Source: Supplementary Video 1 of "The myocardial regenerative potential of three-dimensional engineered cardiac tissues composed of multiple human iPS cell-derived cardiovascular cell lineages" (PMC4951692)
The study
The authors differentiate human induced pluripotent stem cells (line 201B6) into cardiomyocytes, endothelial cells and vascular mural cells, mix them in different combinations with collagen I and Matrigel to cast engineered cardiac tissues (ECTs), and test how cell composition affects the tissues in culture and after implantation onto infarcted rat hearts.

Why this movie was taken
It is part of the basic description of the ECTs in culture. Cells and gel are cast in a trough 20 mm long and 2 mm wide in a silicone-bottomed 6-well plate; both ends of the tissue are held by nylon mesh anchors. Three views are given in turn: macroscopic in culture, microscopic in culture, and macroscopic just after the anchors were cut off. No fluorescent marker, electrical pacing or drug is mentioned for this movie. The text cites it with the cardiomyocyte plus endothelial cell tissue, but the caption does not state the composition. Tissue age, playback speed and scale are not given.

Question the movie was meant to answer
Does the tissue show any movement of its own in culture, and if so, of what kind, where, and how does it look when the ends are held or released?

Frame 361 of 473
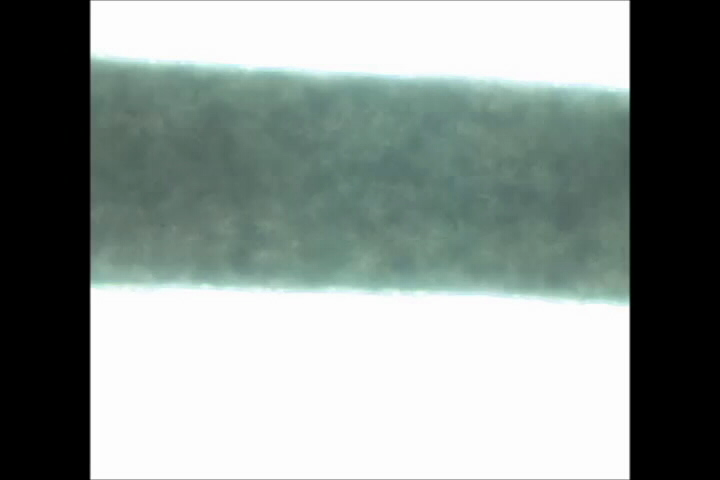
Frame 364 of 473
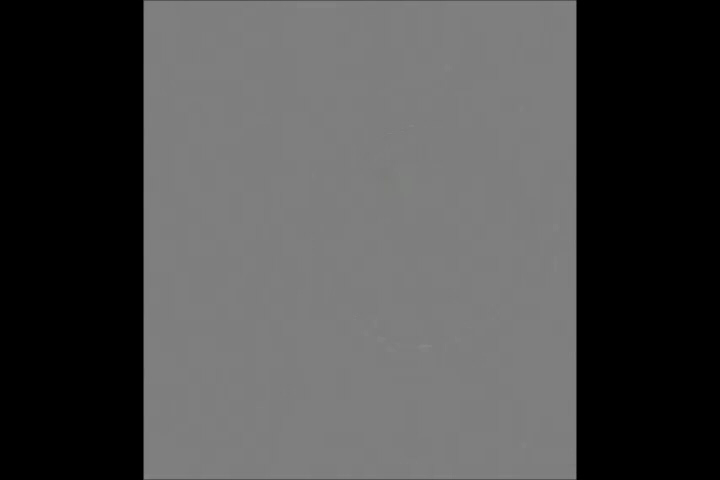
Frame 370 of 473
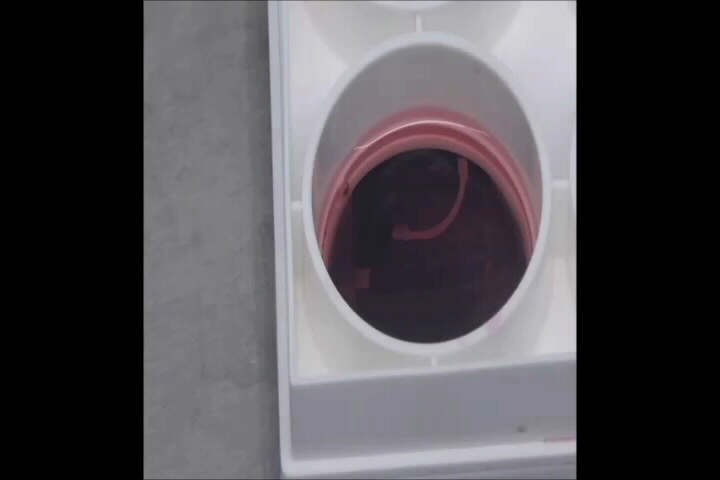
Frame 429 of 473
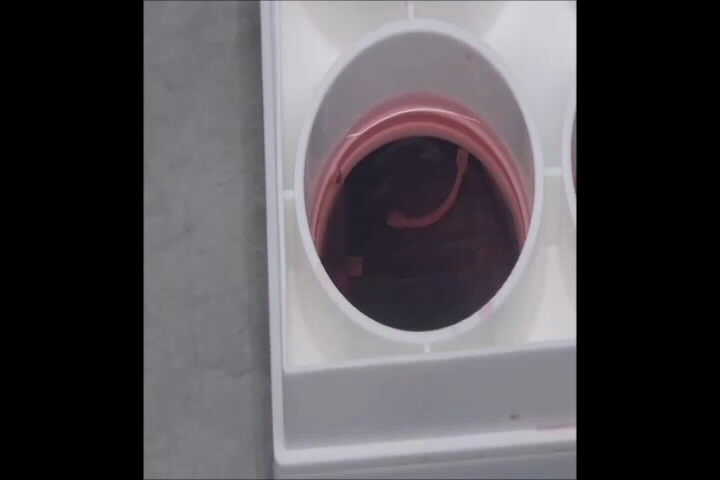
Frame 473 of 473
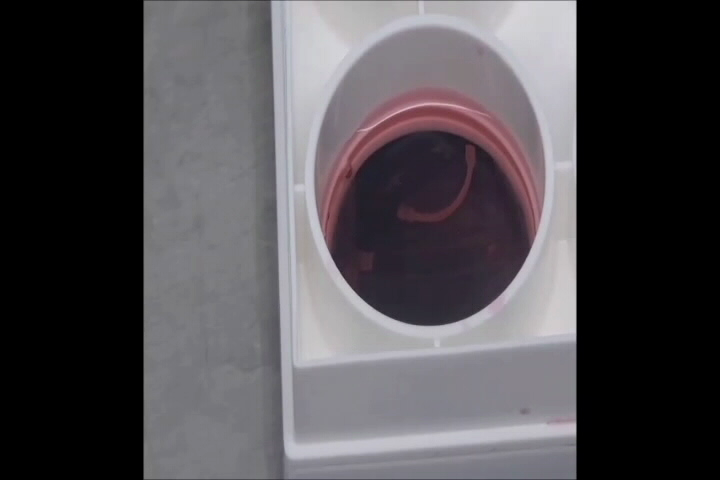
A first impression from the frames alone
The cut cord unbends with each twitch instead of curling up or drawing its ends together. Seen: the cord rests curved. Near frames 384, 420 and 451 it briefly straightens, losing about half or more of its bend, and its ends move roughly 5-10% apart before it returns to the same curve. Established: a uniformly contracting free strip should mainly shorten, and a strip contracting more on its concave face should curl further. Inference: the two faces are mechanically different. Either the convex face holds more or stronger cardiomyocytes, or the concave face is more compacted and stiffer, so passive prestress sets the bend and active stress opposes it. This could arise from cells settling before the gel set, or from different nutrient access at the free and silicone-facing surfaces. A caveat is that the longer-lasting curved state is only assumed to be diastole.

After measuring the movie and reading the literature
Cut heart-muscle cord straightens at each beat
One strip of lab-grown human heart tissue, cut free from its anchors, rests curved and in 3 of 3 filmed beats briefly straightens so that its ends move apart, which suggests (but does not prove) that one side of it shortens more than the other.

First, what could not be tested: there is no calcium signal, no side view, no section of this cord and no second free cord. The cause is therefore inferred. What follows rests on one cord and three beats.

Engineered heart muscle is usually measured while held at both ends, where it can only pull. This movie ends with a cord just cut free. A uniform curved strip should shorten without changing its angle. In 3 of 3 beats this cord straightens instead. After removing camera motion and tracing the cord, its central bend is about 90 degrees at rest and 51, 50 and 33 degrees at the peaks. The ends separate by about 13, 13 and 20%, or 8-14% when the anchor ends are left out, while the visible length falls 1-3%. The middle moves opposite to the ends. The trace is stable at two mask settings and breaks at two stricter ones, but the change is plain in raw frames. The rest shape is not perfectly restored.

A cord that merely rolled about its ends would not separate them. Roll plus tilt is possible but needs a lift of roughly 8 mm. Some twist is likely, since the mesh tabs change width. That the straight state is contraction is inferred from its brevity alone: rise and fall are similarly fast and no thickening was seen, so the reverse reading keeps about 15%.

The best reading is a cord unequal across its thickness, with roughly 5-9% strain difference between faces. The anchored cord also sways sideways. The paper's own Supplementary Fig 9 shows heart muscle cells crowded and aligned toward one edge in 2 of 3 tissue types. However, the third, CM+EC, which the text links to this video, shows no clear band. Whether the convex side has more muscle or the concave side stiffer matrix cannot be told.

In the text and figures I read, the source paper does not describe the motion. Static curling after release is known and used to measure prestrain (PMC10215511); designed layered constructs twist or bend. What is left as new is the reversible loss of that curl at each beat in a nominally uniform cord. It is a real but small observation: a new case of a known mechanical kind. Side views, calcium imaging, marked casting faces and more cords would decide it.

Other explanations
Probabilities overlap because some can coexist. (A) Rigid roll or lift of a cord of constant curvature: about 8%. For: single oblique view. Against: a pure roll about the chord leaves chord unchanged and should shorten projected arc by about 14%; chord rose and arc fell 1-3% in 3 of 3 beats. Roll plus tilt could mimic it if one end lay about 30 deg (roughly 8 mm) out of plane at rest, likely more than the medium depth, which is not given. (B) Axial twist rotating part of the bend out of view, together with unbending: about 30% as a contributor. For: tab width changes, noisy. Against as sole cause: chord growth. (C) Curved state is contraction, straight state relaxation: about 15%. For: rise and fall similar, no thickening, no calcium. Against: duty cycle. (D) Wall or floor contact: about 10%. For: upper tip near the wall at peaks. Against: both ends and middle move. (E) Camera, codec or duplicates: under 2%; seen in raw frames and after registration.

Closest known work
Nearest: PMC10215511 (opened by keyword). Collagen hiPSC cardiac tissues taken off posts curl in a stress-free bath; curling angle measures prestrain. Same: release gives a resting curl. Differs: static images after 10 min; the passages read give no change of curl with beats. It also reports aligned sarcomeres only at the edges in dense tissues. Left as new: a beat-linked, reversible loss of 43-65% of that curl, in one cord. PMC5377302 (same group, opened by keyword): released tissues keep their geometry; bundle sections elliptical; at high cell number myocytes mainly at surfaces; no beat-linked bending in passages read. PMC11653608 (opened by keyword): tissues designed with two layers at 90 deg twist on contraction; layering is by design. PMC10520681 (opened by keyword): myocytes on a gel cantilever, with contraction read from curvature; a designed bilayer.

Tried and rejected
First centreline script returned no output; rewritten. Camera motion: rejected by registration. Pixel aspect: rejected by rescaling. Pure roll about the chord: rejected by chord growth. Rapid onset as a sign of contraction: dropped, rise and fall are similar. Thickening as a sign of contraction: not resolved. Claim that mask clipping biases the chord low: withdrawn. Mask thresholds 11 and 14: tracing fails. Beat-rate comparison between views: abandoned, periods of about 20, 41 and 31-35 frames with uneven playback. Video 2 as replicate: unsuitable. Ten searches (titles and abstracts only) found no report of beat-linked unbending of a free engineered cardiac cord; weak evidence of absence.

